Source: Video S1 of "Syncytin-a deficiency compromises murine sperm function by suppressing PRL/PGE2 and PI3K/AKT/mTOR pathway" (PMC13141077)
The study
The authors made mice in which the endogenous-retroviral envelope gene syncytin-a (syna) is deleted using a prostate-epithelium Cre driver (probasin-Cre; syna f/f, called syna CKO). They compare the males with wild-type (WT, syna f/f) controls for fertility, reproductive organs and sperm.

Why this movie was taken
It is one of a pair of sperm motility recordings, one WT and one syna CKO. From the file order this should be the WT control; no label in the frames confirms it. Sperm were released from the cut cauda epididymis into PBS at 37 °C for 20 min and placed on slides. It is a single panel of transmitted light with no described stain or fluorescent marker, so the blue-grey colour carries no information. The paper describes normal mouse sperm as having a curved, sickle-shaped head, neck, midpiece, principal piece and end piece. Small round objects in the field are not identified by the paper. The file has 11 frames; frame interval, magnification and scale are not given.

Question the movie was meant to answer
How do the sperm move, in extent and direction, for comparison with the other genotype?

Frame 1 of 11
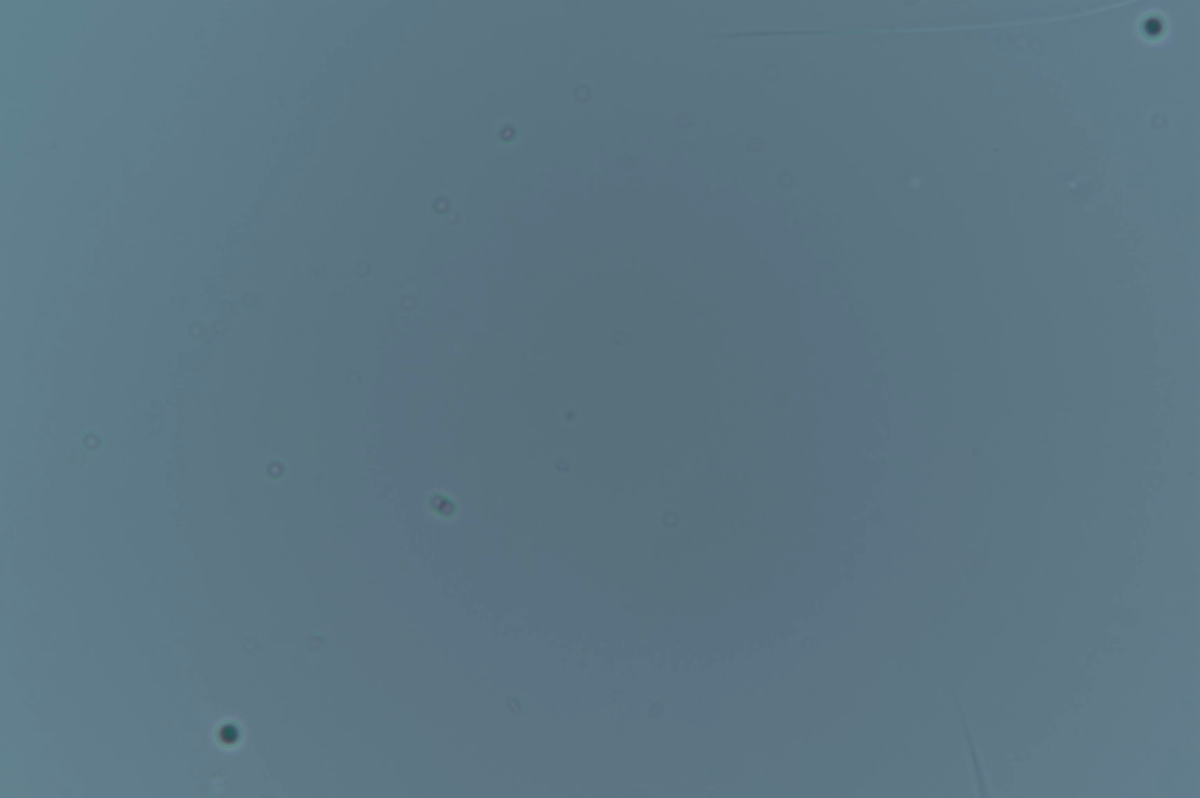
These are mature mouse sperm released from the cauda epididymis, each built to carry a sickle-shaped head with a flagellum. In mouse sperm generally, dynein motors slide the axoneme's microtubule doublets against one another to bend the tail. Mitochondria packed in the midpiece and glycolysis along the principal piece supply the ATP. Sperm are held quiescent in the cauda and start beating when diluted. Plain PBS lacks the bicarbonate and albumin used for capacitation, so basic activated swimming is the likelier behaviour here, rather than full hyperactivation.

The recording, probably the WT control, sets the reference for how far and in which direction sperm travel. The deletion it is compared with targets prostate epithelium, yet cauda sperm have not yet met prostatic fluid, so a motility difference would need an indirect route or Cre activity elsewhere.

At this moment the field holds very few cells. Two fine, tapering filaments, one gently curved along the upper edge and one entering from below, are probably flagella whose heads lie out of view; no sickle-shaped head is identifiable. The scattered round bodies and the two-lobed one could be shed cytoplasmic droplets, other cells or debris. One still image cannot show whether either tail is beating.

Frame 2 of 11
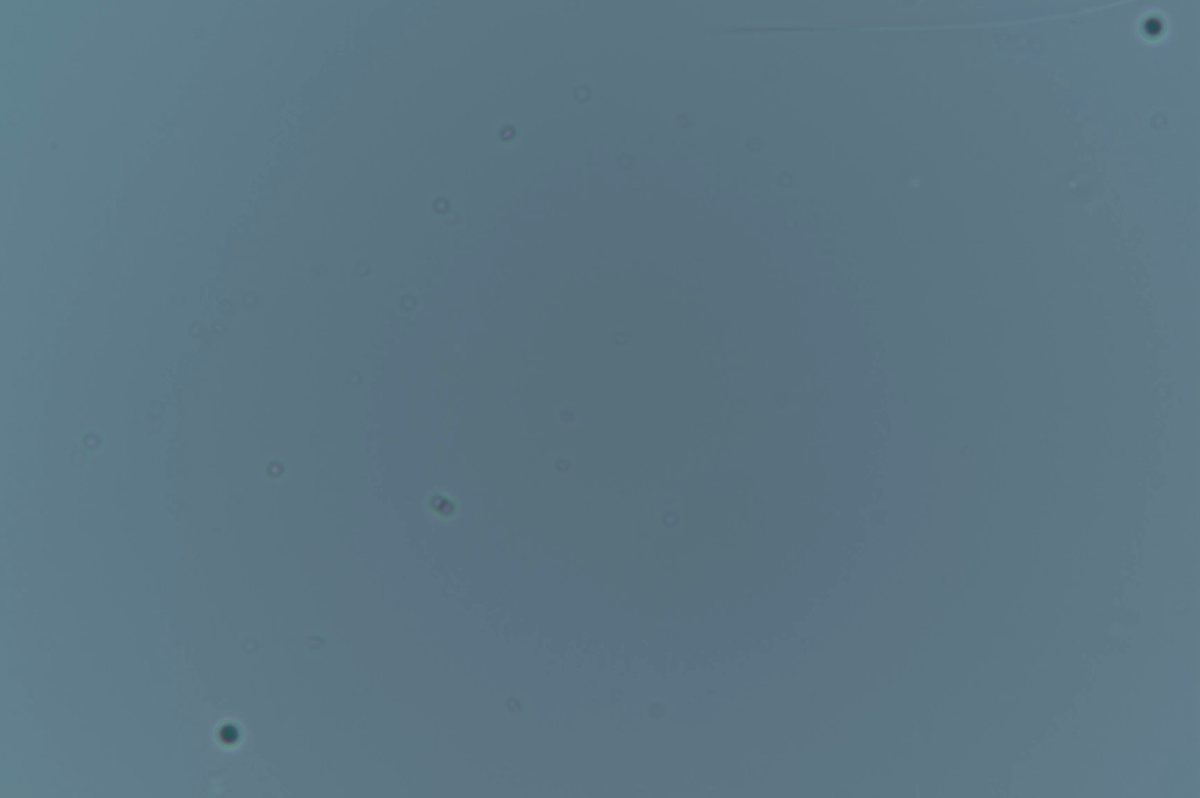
The sperm at the lower edge has moved its flagellum out of view: the fine tail that reached into the field is gone, while the round bodies nearby and across the slide hold their positions. Bulk flow or stage drift would have carried those bodies too, so the tail was probably moving under its own power, with dynein-driven bending pushing the cell. If the thin end inside the field was the tail tip, the head lay beyond the edge and the cell may have swum away head first. A sideways beat or a tilt out of focus would look the same, and the unknown frame interval rules out a speed.

The flagellum along the upper edge stays in place, with its inner end displaced only slightly and its gentle curve kept. That could be a weak beat or a cell held by its head, but one small shift does not establish beating. The unmoving round bodies show no propulsion, which fits droplets, non-motile cells or debris.

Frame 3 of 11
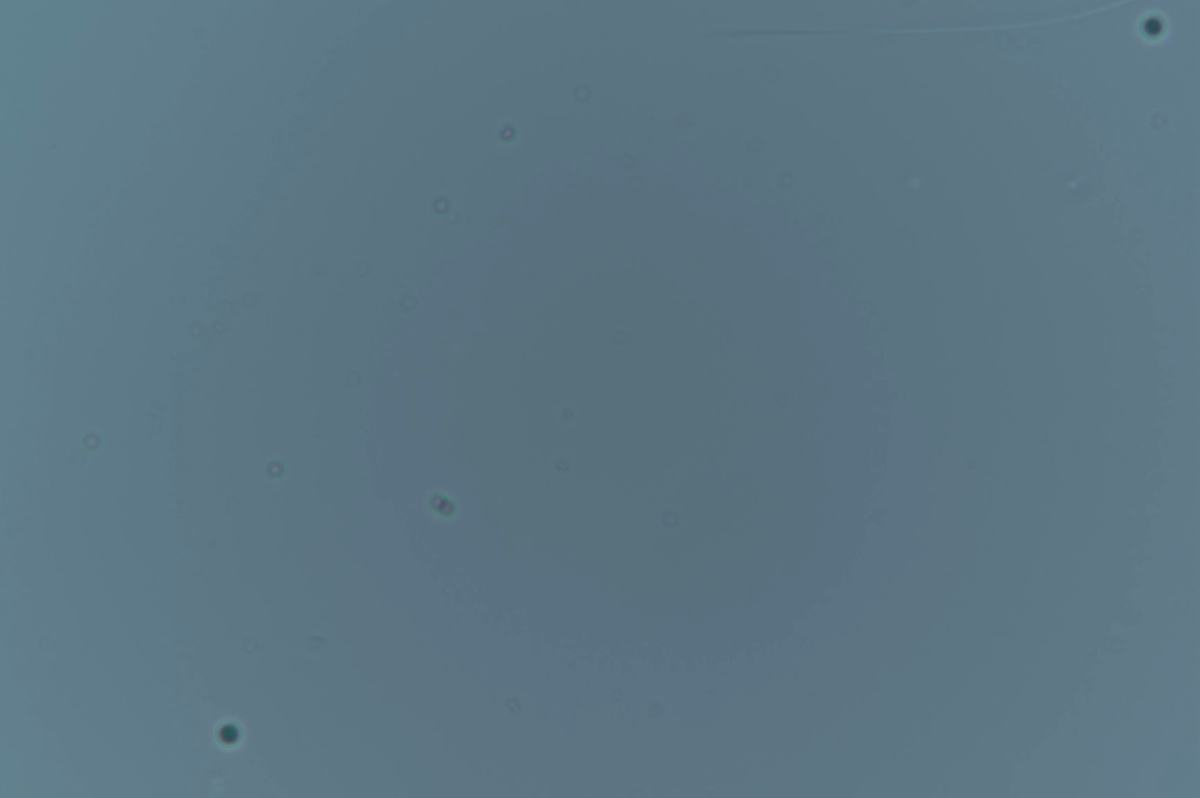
The sperm that left at the lower edge has not brought its tail back into view. This slightly favours a cell that swam away over one beating in place, whose tail should sweep back through the same spot. A single added frame at an unknown interval could still miss that return.

The filament along the upper edge keeps its length, position and shallow curve, with only a marginal shift and no bend travelling along it. A beating mouse flagellum sends bends from the midpiece toward the tip, so this tail, if it is one, is probably quiescent, dead or stuck to the glass. Sampling at the same phase of each beat, or a non-sperm fibre, could look the same. The round and two-lobed bodies also hold their places, so the fluid is nearly still and there is no drift that could be mistaken for swimming. No sperm shows measurable progress over this interval.

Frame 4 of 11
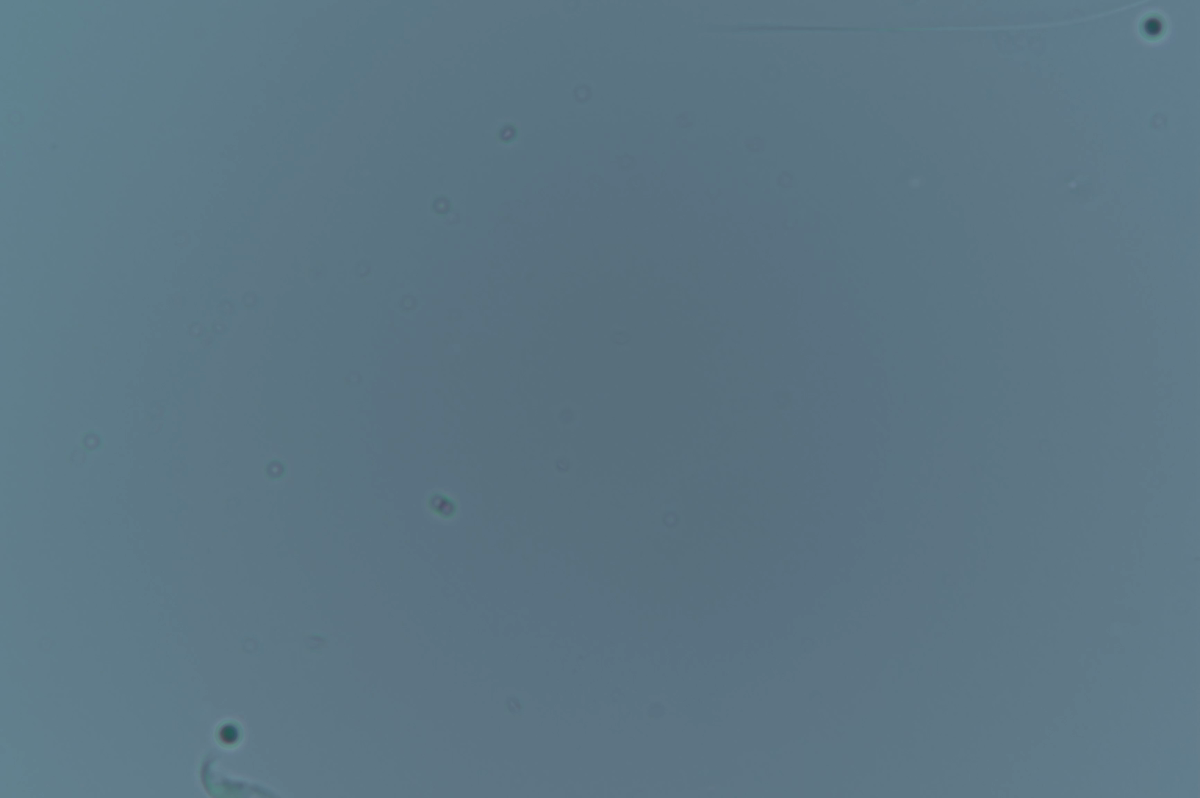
A sperm has pushed its head into view at the lower edge, beside the dark round body and roughly ten head lengths along from where the first tail disappeared. The broad outline curves to a hook, and a narrower shaft leaves its far side along the edge, so this is probably the sickle-shaped head with its neck. It is the first head in this movie, though a sharply bent midpiece cut off by the edge could look similar. The round bodies stay put, so flow did not carry it in; dynein-driven beating of a tail still out of view probably did. One appearance cannot distinguish forward swimming from a head swinging side to side as its tail beats.

The new site does not count against the earlier idea that the first sperm swam away. It could be that cell, after travelling below the view, or a second one, and nothing yet links the two.

The upper filament flexes slightly: its thin end and its hidden end shift in opposite directions against an unmoving neighbour. That suits weak bending of a tethered tail better than drift, but no travelling bend is resolved and active beating remains unproven.

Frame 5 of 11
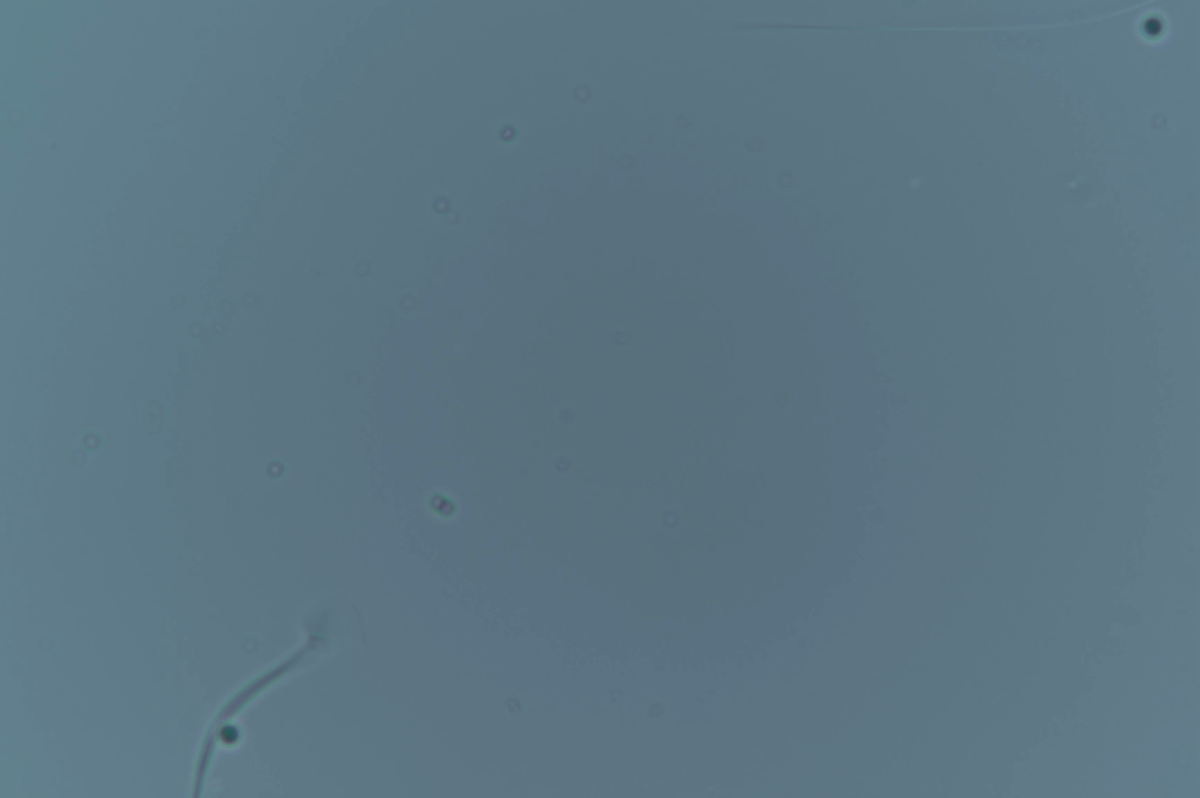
The sperm at the lower edge has swum into the field, probably head first. Its leading end now lies well inside, past the dark round body, with a thick shaft trailing back to the edge. That supports reading the earlier hooked outline as a head and favours real advance over a head swinging in place, although a large swing about a point outside the view is not excluded. The round bodies have not moved, even the one beside the shaft, so the flagellum probably supplied the thrust.

The shaft is probably the midpiece, where the mitochondrial sheath and outer dense fibres make mouse tails thick and stiff, consistent with its shallow curve rather than a sharp bend. The head is only a faint smudge with a fainter arc ahead of it, probably because the cell is tilting or rolling out of focus, or moving fast enough to blur.

The upper filament again shifts only slightly, so it still shows no propulsion.

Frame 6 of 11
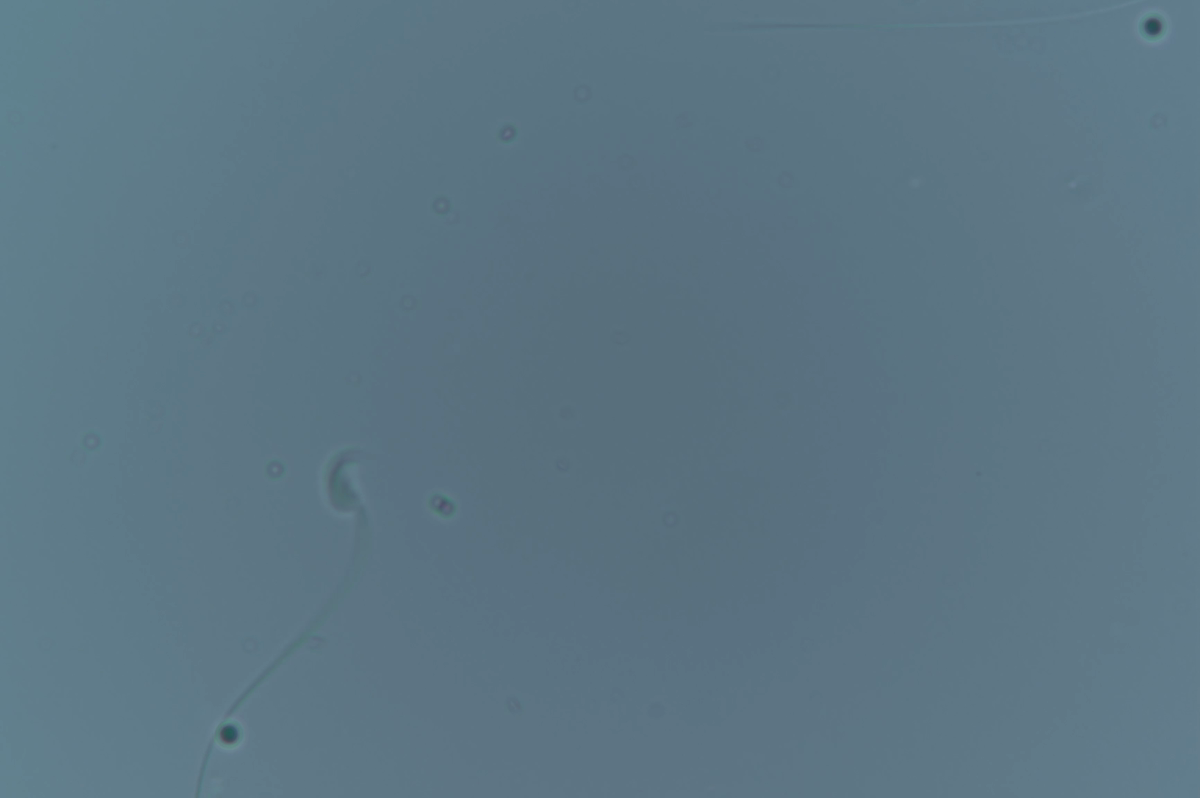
The sperm is swimming head first into the field, settling the doubt left at frame 5. Its neck has advanced by roughly two head lengths while the surrounding bodies stay put, and the flagellum trails past the same dark body to the edge. A head swinging about a fixed point would not draw this extra length of tail into view.

The flagellum is now S-shaped. The bend beside the dark body stays nearly fixed on the slide as the cell moves forward, so it lies farther tailward along the flagellum, while an opposite bend occupies the region behind the neck. This fits dynein-driven bends passing toward the tip and pushing against the fluid, although a missed beat cycle could give the same pair of shapes.

The head now shows its curved hook, where a faint edge-like smudge lay before, so the cell has probably rolled or tilted. The bend behind the neck is concave away from the hook, but one frame cannot establish a beat bias or hyperactivation. The upper filament's bow flattens by about a tenth of a head length while its thin end stays put, which suggests weak flexing without progress.

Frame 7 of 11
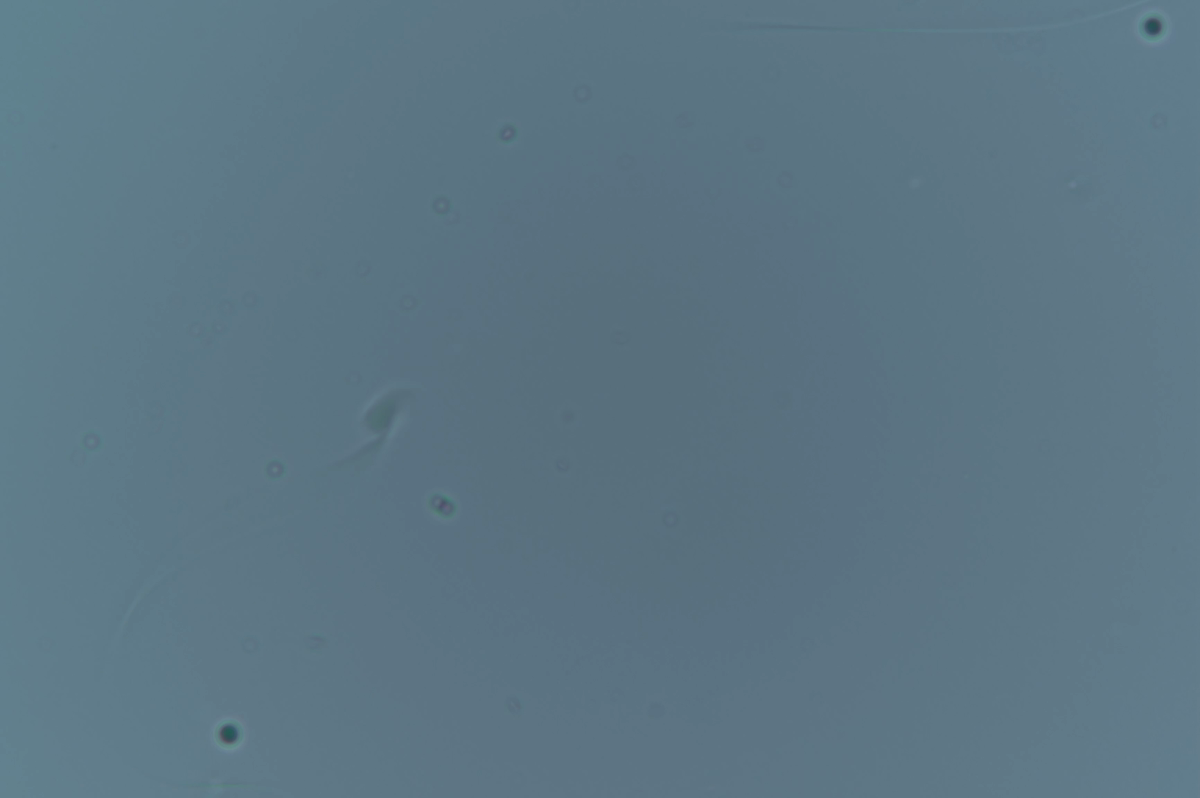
The sperm is still swimming head first, and its flagellum has made a broad sideways stroke. The neck has advanced by about one head length, less than over the previous interval. The middle of the tail no longer passes the dark body but lies roughly two head lengths to one side, opposite the hook. The head has turned toward its hook side, which fits the tail's sideways force being balanced by counter-rotation of the head (yaw).

The bend at the neck is still concave away from the hook but much sharper, and a long opposite bend lies farther back. The far tail curves round with it and comes back into view as a thin, nearly level line below the dark body, probably because the end still trails along the route by which the cell arrived. Dynein-driven sliding has probably strengthened the neck bend, but one sharp angle does not show hyperactivation. Part of the tail between these bends almost vanishes, probably because it beats out of the focal plane or blurs.

The upper filament bows slightly more near its hidden end while its thin end stays put. That modestly favours weak flexing over complete immobility, still without progress.

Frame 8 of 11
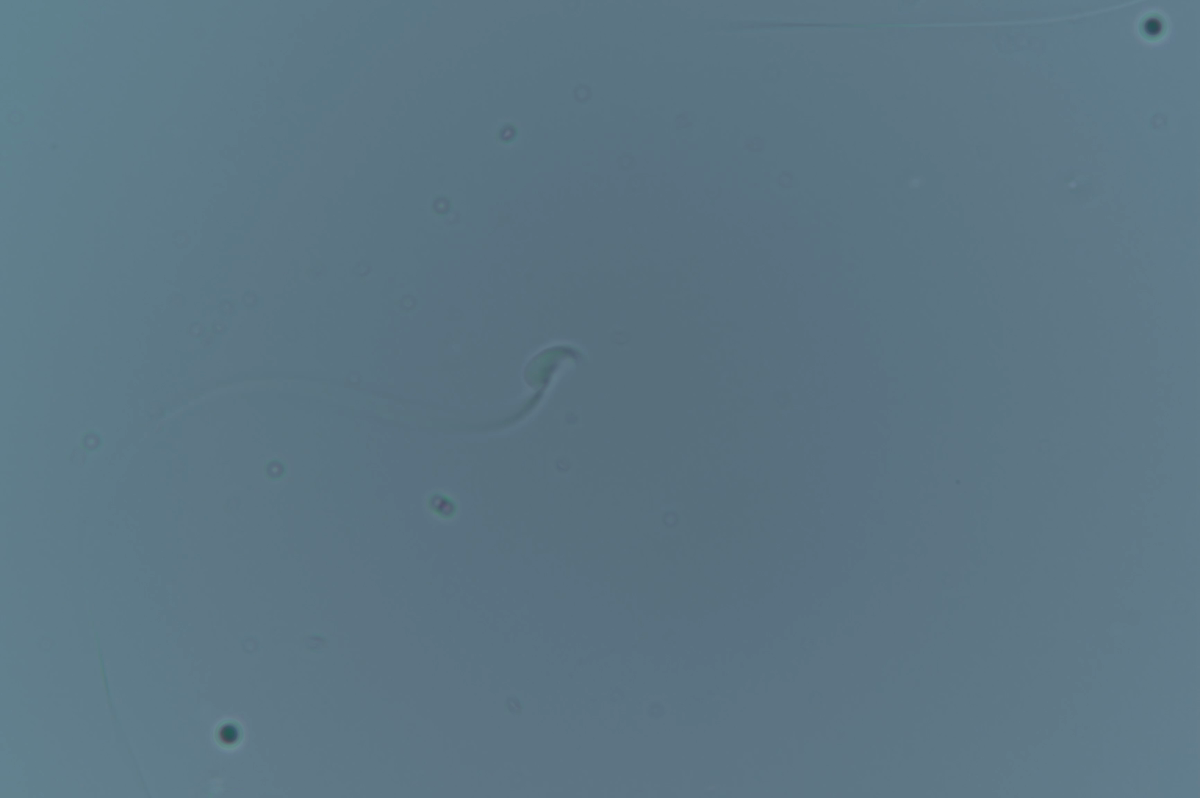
The sperm is swimming steadily head first and covering more ground: its neck has advanced about two and a half head lengths, against little more than one last time. Its path has veered toward the hook side, continuing the head's earlier turn, so the previous short step was probably a phase of the stroke spent more on yaw than on progress.

The sharp bend at the neck has become a rounder curve just behind it, still concave away from the hook, with a broad opposite bend farther back. That fits dynein-driven bending passing tailward and spreading along the stiff midpiece, though a missed beat could look the same. The open curves give no sign of hyperactivation. The head lies flat, its hook sharp; the rear tail looks doubled, probably from sideways motion during exposure.

Beyond the rear bend the flagellum continues through a faint, out-of-focus stretch into the fine filament near the dark body and out across the edge, so that filament is this sperm's own far tail. The whole tail bows round toward the hook side, the same side to which the path is curving. The upper filament shows no progress.

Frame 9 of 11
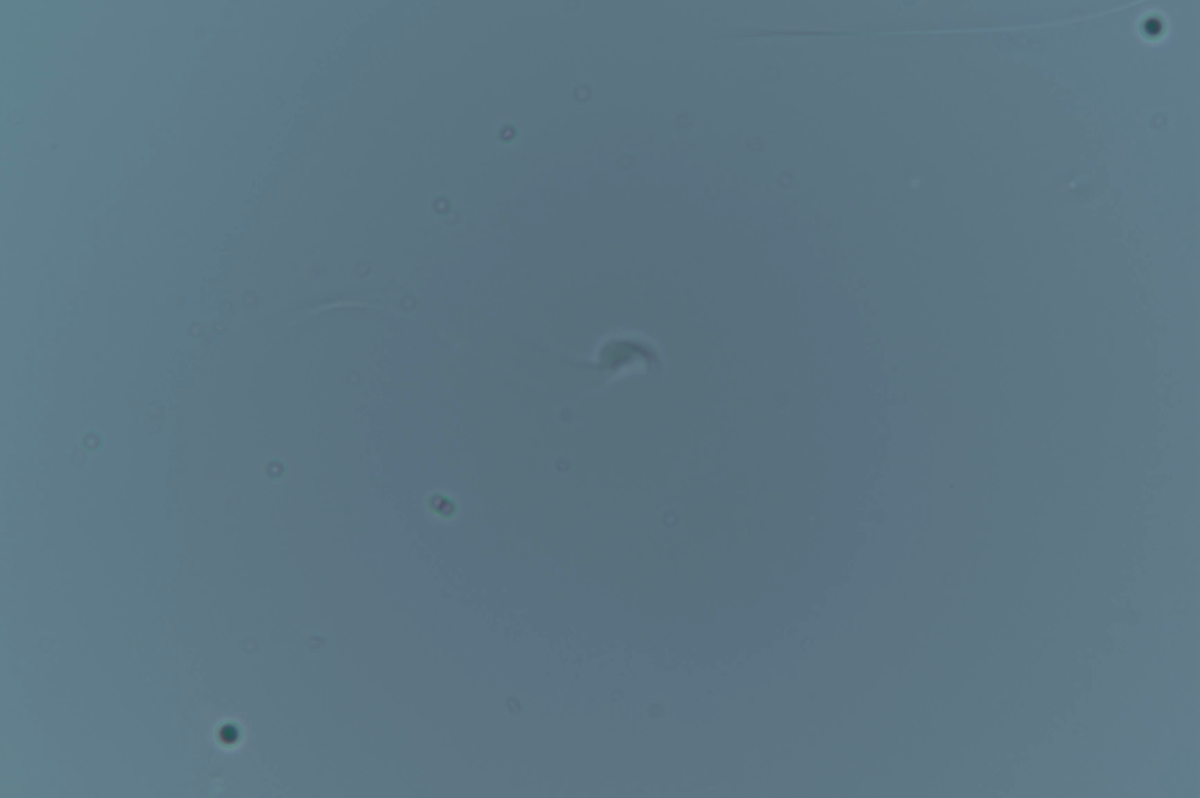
The sperm keeps swimming head first but turns more than it advances: its neck moves only about one head length, while the head swings further toward its hook side. Together with the short, turning step at frame 7 and the long step at frame 8, this supports progress that varies with stroke phase. Repeated turns the same way suggest an asymmetric beat, though too few positions are sampled to call the path circular.

The flagellum has swept across to the side opposite the hook, consistent with head yaw balancing the tail's sideways force. The curve behind the neck has nearly straightened, probably as dynein activity switches to the opposing doublets. The rear bend remains about four head lengths back, so this pair of frames does not itself show it travelling tailward. The pale streak beneath the softened head is probably motion blur, not another tail.

The far tail has left its place beside the dark body and can scarcely be followed beyond the rear bend, probably because it has moved out of focus.

